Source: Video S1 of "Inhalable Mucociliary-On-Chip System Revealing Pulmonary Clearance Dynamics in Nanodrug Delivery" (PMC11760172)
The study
The authors grow primary human small airway epithelial cells at an air-liquid interface on a porous membrane in a two-channel chip, until they carry cilia and a mucus layer. A pump system sends breathing-like airflow through the upper channel, to study how airflow affects mucociliary clearance and inhaled nanocarriers.

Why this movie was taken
It belongs to a comparison of particle movement with no airflow, low shear stress and high shear stress. The supplement lists this file as high shear stress (elsewhere defined as 15 mL/min, 30 breaths/min, a 2 s cycle, one-way valve). Red spots are 2 µm carboxylate-modified polystyrene fluorescent beads, aerosolised onto the apical surface; cells, cilia and mucus are not labelled. Single panel, inverted fluorescence microscope, 20×, 536 × 536 pixels. Methods state recording at 30 fps for 1–5 min; this file contains many repeated frames, so its true time step is unsure. No clock or scale bar is printed, and the airflow direction in the frame is not stated.

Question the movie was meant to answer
How do particles on the mucus surface move in this airflow condition, in what direction, how fast and how uniformly?

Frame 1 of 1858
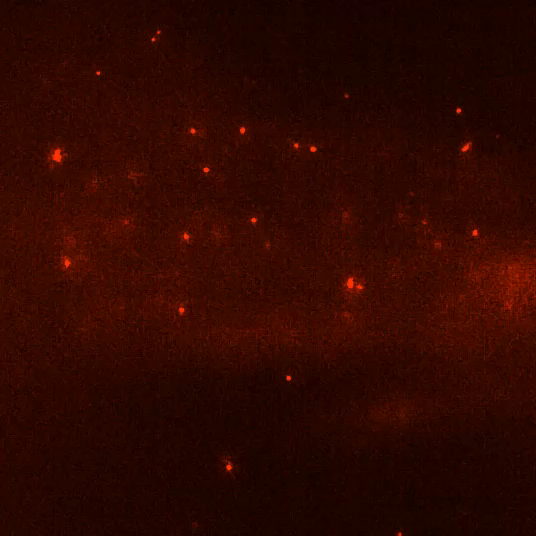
The small airway epithelium clears inhaled particles by pairing two products: secretory cells release mucins that swell into a sticky gel, and multiciliated cells beat in the watery layer beneath, their tips pushing that gel along. Net transport requires neighbouring cells to align and coordinate their strokes. Air moving over the surface can drag the mucus directly, and in other airway cultures shear also triggers ATP release and calcium signalling that quicken the ciliary beat. This recording, listed as high shear, asks how mucus carries particles under that load.

Only the 2 µm beads are labelled, so they report on cilia and mucus indirectly. Such beads are wider than the typical mucin mesh, and carboxylated polystyrene tends to stick to mucins, so they probably ride with the gel rather than diffuse through it.

At the start, the epithelium carries a sparse, scattered load: roughly twenty distinct beads, mostly single, with a few pairs or small clumps. Fainter, blurred spots suggest that some beads sit at other heights, in uneven mucus or over an uneven cell surface. The broad haze could be out-of-focus beads or autofluorescent cells or mucus. Beads have not gathered into a stream or swirl, but one frame cannot show whether the mucus is moving.

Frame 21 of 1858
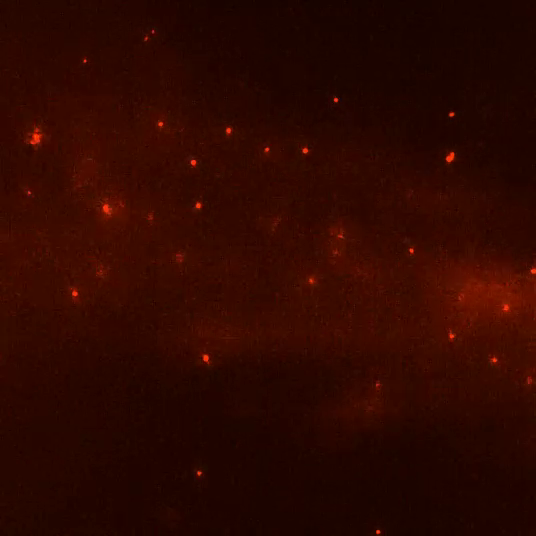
The mucus is being carried across the epithelium in one shared direction, away from the hazy patch at the field's edge, but it is shearing rather than sliding as a rigid sheet. Beads at the margins advance only 1-4% of the field, whereas the fastest in the central band cross about a fifth. One bead exits ahead and new ones enter behind. Paths bend gently, so the drive probably varies locally.

A dim central bead appears to pass its brighter neighbour, so that pair was not a bound clump as I suggested. Two beads side by side at such different speeds probably ride at different depths, one in looser or higher fluid and the other in gel held nearer the cilia.

The beads first creep for about eight frames, then move about three times faster together, with no reversal. A fresh surge of air drag could do this, but so could strained, elastic mucus let go as an earlier push ends, because frame 1 falls at an unknown point in the breathing cycle. Uneven frame repeats could exaggerate the change. Steady ciliary beating alone would not be expected to start so abruptly across the whole field.

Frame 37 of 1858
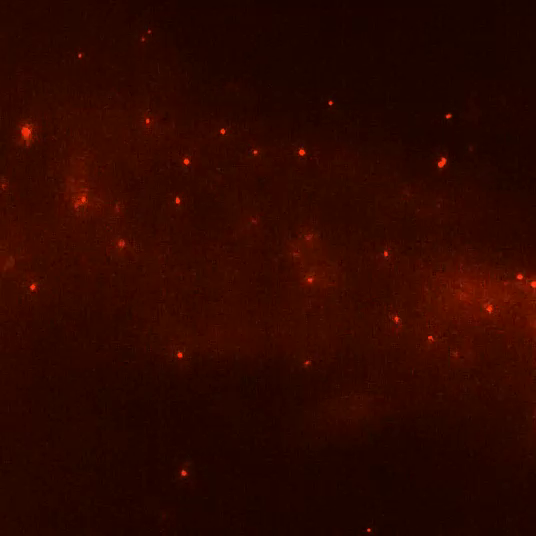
The mucus keeps moving the same way, but the movement is dying away. Fast and slow beads lose speed together, each covering roughly half as much ground late in the interval as early, and none reverses. Such shared slowing suits one connected layer settling toward rest, either as strained gel gives up its stored stretch or as air drag falls. Ciliary beating would not be expected to rise and fall across the whole field this quickly, though it may add a slower drift. Uneven frame repeats still limit any timing.

The shear remains steep. One central bead, which had moved about 7% of the field before, now scarcely moves while dimmer neighbours slide past. It may be held on the cell surface or in anchored gel that settles sooner. Several of the fastest beads are blurred and many slow ones sharp, which supports transport at different depths, although some sharp beads also move fast.

Paths are curved. Beads nearer the hazy patch converge on the central band from both sides, whereas those farther along turn together toward one margin, so the flow is steered locally rather than running straight along the channel.

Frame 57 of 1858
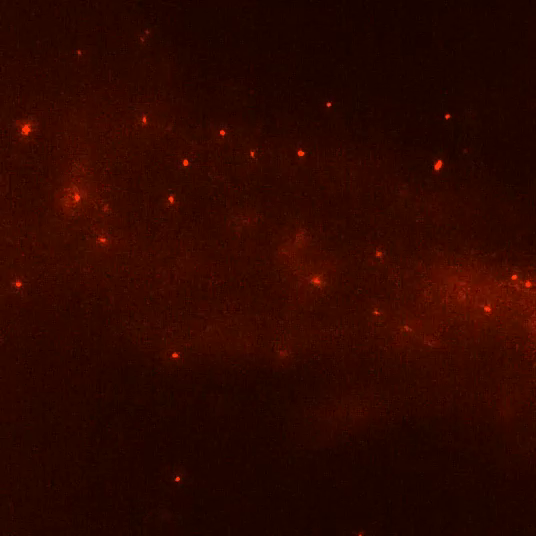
The movement runs down, and the mucus then starts back the other way. Most beads keep moving the earlier way at first and slow nearly to a halt, then reverse within the last few frames. The fastest beads regain roughly a fifth of the ground they covered. Nearly fixed ones barely shift, so this is not the whole view moving, and repeated frames could not produce a reversal by themselves.

Fast and slow beads turn together, so one drive probably acts on the whole field. A new air push toward the hazy patch would do this. Recoil of stretched gel or a weak return flow could look similar at first, but the layer had almost come to rest, which leaves little stored strain to explain a sudden start. Steady ciliary beating alone would not readily explain the reversal.

The central bead that stopped early now moves back further than most of its neighbours. It is therefore not rigidly fixed; a stretchable mucus tether is one possibility. It also blurs, as does a drifting bead below it, suggesting that the layer shifts in height too.

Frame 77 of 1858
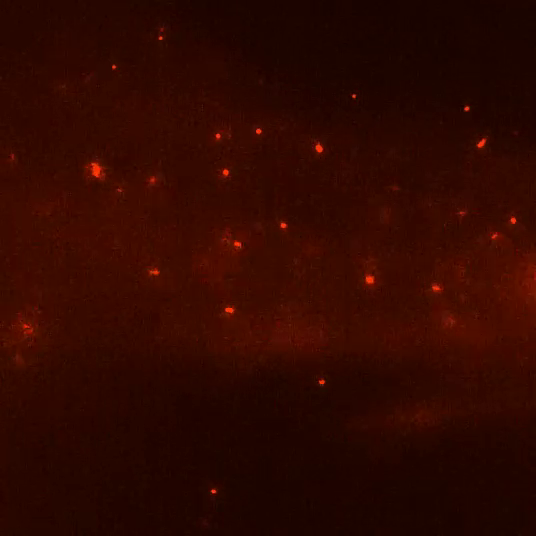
The mucus is thrown back the way it came, which shows that the earlier movement was one leg of a back-and-forth stroke. Within twenty frames the beads rush toward the hazy patch, by about 4% of the field near the slow margin and two-fifths in the central band, and most end somewhat beyond where they stood at the start. They move fastest at first and then slow to a creep. A sudden, field-wide push suits an air pulse, and the slower leg before it suits strained gel relaxing. In cultured human airway mucus, an air pulse likewise carries beads quickly and then slowly, and they recoil when it stops (PMC13178651). Fast and slow beads decay together, so they probably share one drive but sit in mucus of different depth or stiffness. One stroke with uncertain frame timing cannot establish the 2 s cycle or a net gain.

The central bead that had stopped early jumps ahead, then stops while others still move and a dimmer bead passes it; only late does it creep on. This fits a slack mucus tether pulled taut, then slowly stretching or yielding, though a stickier patch could do the same. Above it, a faster bead catches a slow one and their images merge; stacking at two depths or real adhesion are both possible.

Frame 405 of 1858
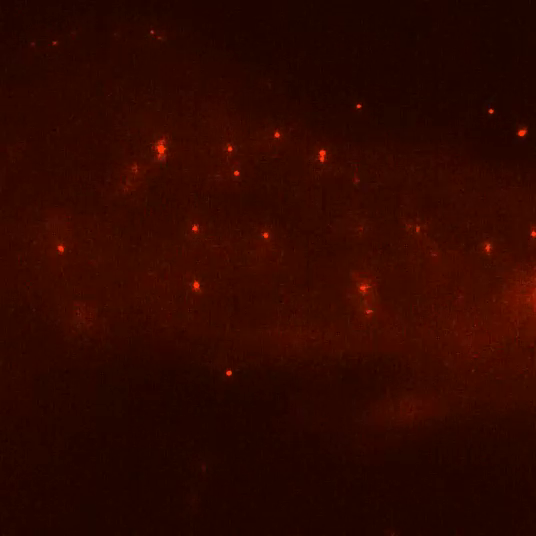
The mucus keeps swinging back and forth, and each swing leaves it a little further on. Its beads creep to a halt, rush one way, slow, then start back along nearly the same lines; by now they have regained nearly half of the latest rush. I call the direction of the rush downstream. Elastic gel recoiling as air drag falls could explain the return; air leaking back past the valve is an alternative. Ciliary beating would not be expected to reverse.

The shear has persisted. Mid-band beads swing about a third of the field, while the slowest swing a few hundredths. A dim bead crosses a slow one and comes back over it, which favours separate depths over adhesion for what is probably the pair that merged earlier.

Compared at full retraction, most beads that can be followed sit 2-7% of the field further downstream after four more strokes, and the brightest clump about 12%. The slow beads keep their arrangement because neighbours advance by similar small steps. Roughly a sixth of each push is never recovered, as expected of viscoelastic mucus that yields slightly under load. A weak ciliary bias could add to this.

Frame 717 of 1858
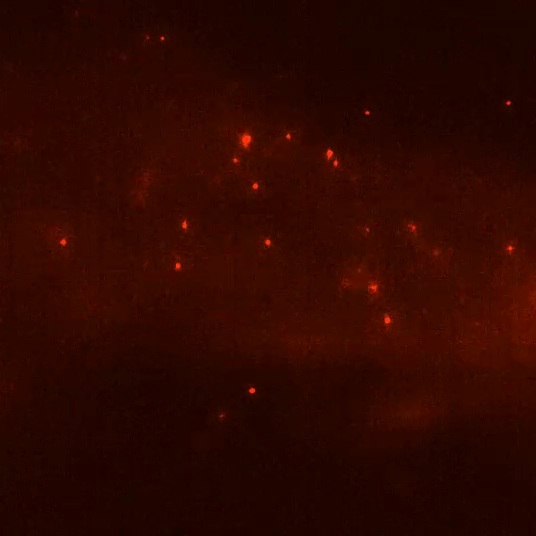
Under repeated air pulses the mucus sloshes and creeps. Each cycle drives it downstream in a short, fast push that smears mid-band beads into streaks. It then sags slightly, lets go and returns more slowly along similar paths. Mid-band beads swing a fifth to a third of the field. Four more strokes have carried most beads only 2-8% of the field further at full retraction, so they keep their arrangement. Elastic gel probably stores and returns most of each push, though air flowing back remains possible.

One bright clump behaves differently. Its retracted position has advanced more than a quarter of the field, overtaking a neighbour, while its swing has shrunk from about 19% of the field to 4%. Late in one return it even moves downstream while beads beside it still retreat. It may have sunk into, or been carried to, slower mucus near the cilia and be moved by their tips; slow yielding or rolling of a sticky clump could also explain this. Cilia may therefore be a minor drive only for the upper, air-driven mucus.

Near the lower margin, two dim beads work inward toward the central band by about a tenth of the field, across the main stroke.

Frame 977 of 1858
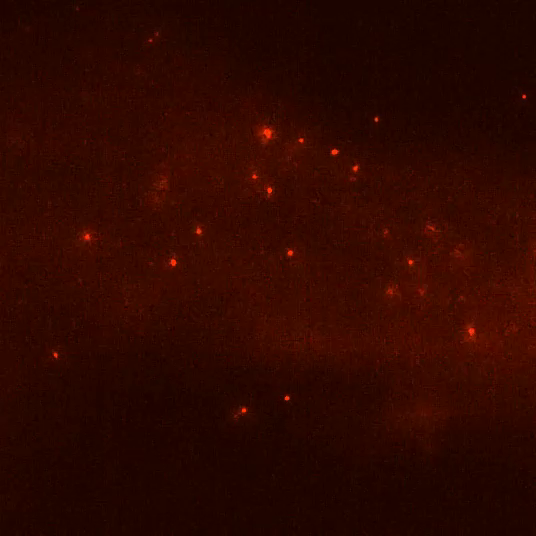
The mucus still sloshes and creeps, and its layers recover in step, which suggests one connected sheet sheared in proportion to depth. In the latest cycle, beads swing by 3 to 36% of the field, yet most have regained roughly 65 to 80% of their own excursion by now. Patches of independently relaxing gel would not be expected to match so closely. The return comes in stages: beads sag slowly, then let go abruptly and tail off, but even their fastest backward step is less than half the push's fastest. Decaying elastic recoil after the air stops would do this, but so would a fading backflow of air.

The return is almost over, so the missing fifth to third is mostly lasting gain. At matched points of the last three strokes, most beads have advanced 2-7% of the field, and one near the lower margin about 11%. Net clearance is therefore slow but shared, not confined to a few beads. A bead has also appeared at the lower upstream edge. Incomplete recoil of yielding gel best fits gains that scale with each bead's swing; a weak ciliary bias could add to them.

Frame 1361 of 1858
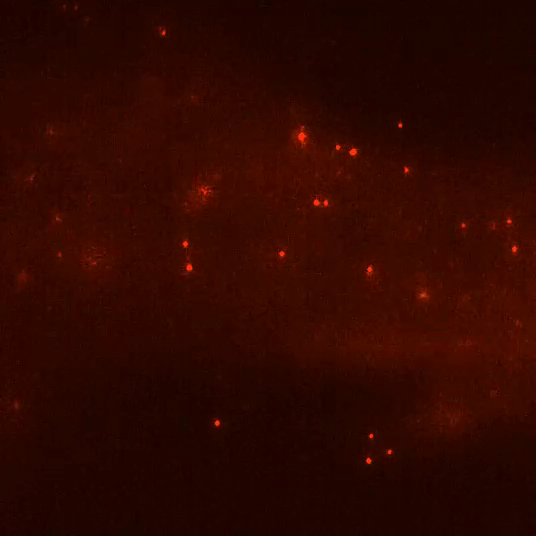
The mucus goes on creeping downstream beneath its sloshing, now far enough for whole groups of beads to have shifted. Over five more strokes most recognisable beads have advanced about 3-18% of the field. The shift is not a cycle-phase effect, because even the most retracted positions of the latest cycle lie downstream of the previous frame.

Beads with larger swings have generally gained more ground, and the slow beads again keep roughly a sixth to a fifth of each push. That fits viscoelastic mucus yielding a little under each air push and recoiling incompletely, though a stronger steady airflow bias could also hold the sheet stretched. Ciliary tips would be expected to carry the deep and upper mucus more evenly, so they are probably not the main drive. One mid-band bead lags, gaining only about 3%. At the other extreme, a lower-margin bead has advanced about 30%, and its track bends away from the central band.

Shear remains steep. Two mid-band beads overlap at rest, separate during the push and converge on the return, so they ride at different depths rather than adhering.

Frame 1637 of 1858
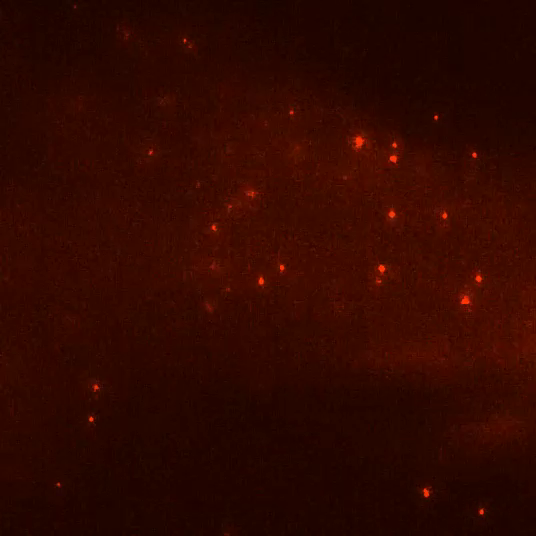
The mucus keeps creeping downstream beneath its sloshing, so clearance under this airflow is a slow remainder of a large back-and-forth motion. Even at full retraction in the latest cycle, recognisable beads sit about 3-9% of the field beyond their previous places. Beads with larger swings have again mostly gained more, as expected if the gel yields slightly under each fast push and recoils incompletely. In the current frame the return has just begun, and several beads have regained a similar 13-20% of their strokes.

The shear has also become permanent. The two mid-band beads that nearly overlapped at rest now stay apart even when retracted.

The lower margin now clears sideways. One lone bead there moves straight away from the central band by about a fifth of the field and leaves the view, with almost no net lengthwise gain. It keeps going during both strokes and even while the other mucus is nearly at rest. The nearby trio spreads the same way, its members shifting by 1-10%. A purely lengthwise air push would not readily do this. A locally misaligned ciliary patch is one possibility; mucus spreading sideways or deflected airflow are others.

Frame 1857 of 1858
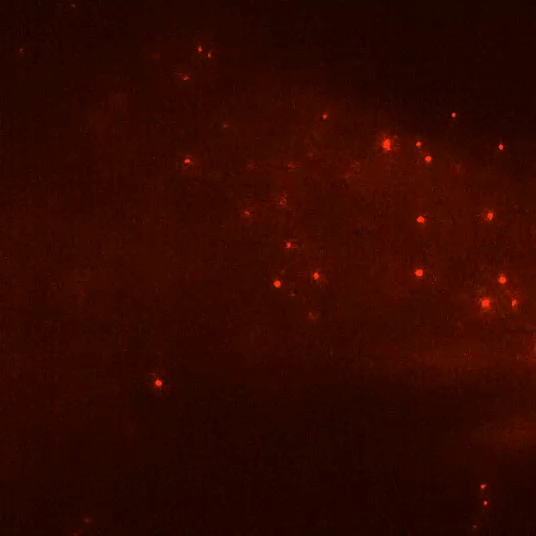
The mucus ends the recording as it has behaved throughout: each air push shears it downstream, and most, but not all, of that strain comes back. At matched points of the return stroke, recognisable beads sit about 2-8% of the field further on, generally more where swings are larger. The current frame catches them just past full extension. The latest push covered about half its stroke in four frames and roughly 90% in twelve. The preceding return sagged slowly, let go about 36 frames after its push began, and took over fifty frames in all, never matching the push's pace. Beads at the margin and in the central band followed the same curve once scaled to their own swing, which suits one connected elastic layer. Uneven frame repeats limit this comparison; asymmetric airflow remains possible.

A dim bead low on the upstream side moves away from the central band by about a fifth of the field over three strokes, although it swings lengthwise only about 4%. A companion does the same and fades near the edge of the view. Locally misaligned cilia could drive that steady motion, as could sideways mucus spreading. Lower downstream beads instead largely retrace slanted paths, so their sideways motion is mostly reversible.

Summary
Inhaled particles stick to mucus, which cilia or moving air can carry. Here the mucus behaved as a viscoelastic sheet under a repeated load. From frame 57 it made 24 fast strokes, one about every 77 frames. The recording opens on a return leg. At the stated 30 fps a cycle would last 2.6 s rather than the set 2 s, so true time is unsure.

Each cycle is a fast push, a slow sag, an abrupt release 30-40 frames after the push began, then a decaying return. That suits air that is on for about half the cycle. Swings run from a few to 36% of the field. Net creep along the fast stroke is present from the first cycles to the last: two slow beads kept on average about a fifth to a sixth of each push, with no clear late onset. Retracted positions of most followed beads gained 2-8% of the field per three or four strokes. Air pulses probably drive the strokes and incomplete elastic recoil the creep; an air pulse does both in other human airway cultures (PMC13178651). Cilia, unlabelled, may contribute.

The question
The movie answers this partly. Particles oscillate mainly along one axis, with a small net drift along the fast stroke that is larger where swings are larger. Motion is synchronous but not uniform: mid-band beads swing a fifth to a third of the field and marginal ones a few hundredths. Near the end, a push covered about 90% of its stroke in twelve frames and a return took over fifty. Compared at full retraction, three slow beads gained about 20-30% of the field over the recording, and the bright clump about 60%.

Absolute speed is not given, because scale and frame timing are missing. Airflow direction is unstated, so "downstream" means only the fast stroke. One condition cannot show what high shear changes, nor separate air drag from ciliary transport.

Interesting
1. A steady share of each push is never recovered, and beads at all speeds follow the same scaled return curve. Clearance may thus depend on how elastic the mucus is; elsewhere, concentrated mucus recoils more and gains less (PMC13178651). Confidence in the share is good for the slow beads tracked throughout; its cause is probable. Vary mucus concentration, add a mucolytic, and stop the flow to test recovery.

2. One bright clump stopped swinging with its neighbours between frames 361 and 673, gained over a quarter of the field, and moved forward late in a return while others still slipped back. It may have reached mucus driven by cilia. The motion is clear, its cause a guess. Arrest the cilia and track beads in depth.

3. Sideways flow at the lower margin reversed. Dim beads moved inward between about frames 209 and 985, yet a bead near the same place moved outward by a fifth of the field between 1361 and 1601 and left, even in the quiet phase. A fixed patch of misaligned cilia would not readily do both, so mucus spreading or deflected air may matter. I am fairly sure of the motion. Map ciliary beat direction beneath tracked beads, then arrest the cilia.

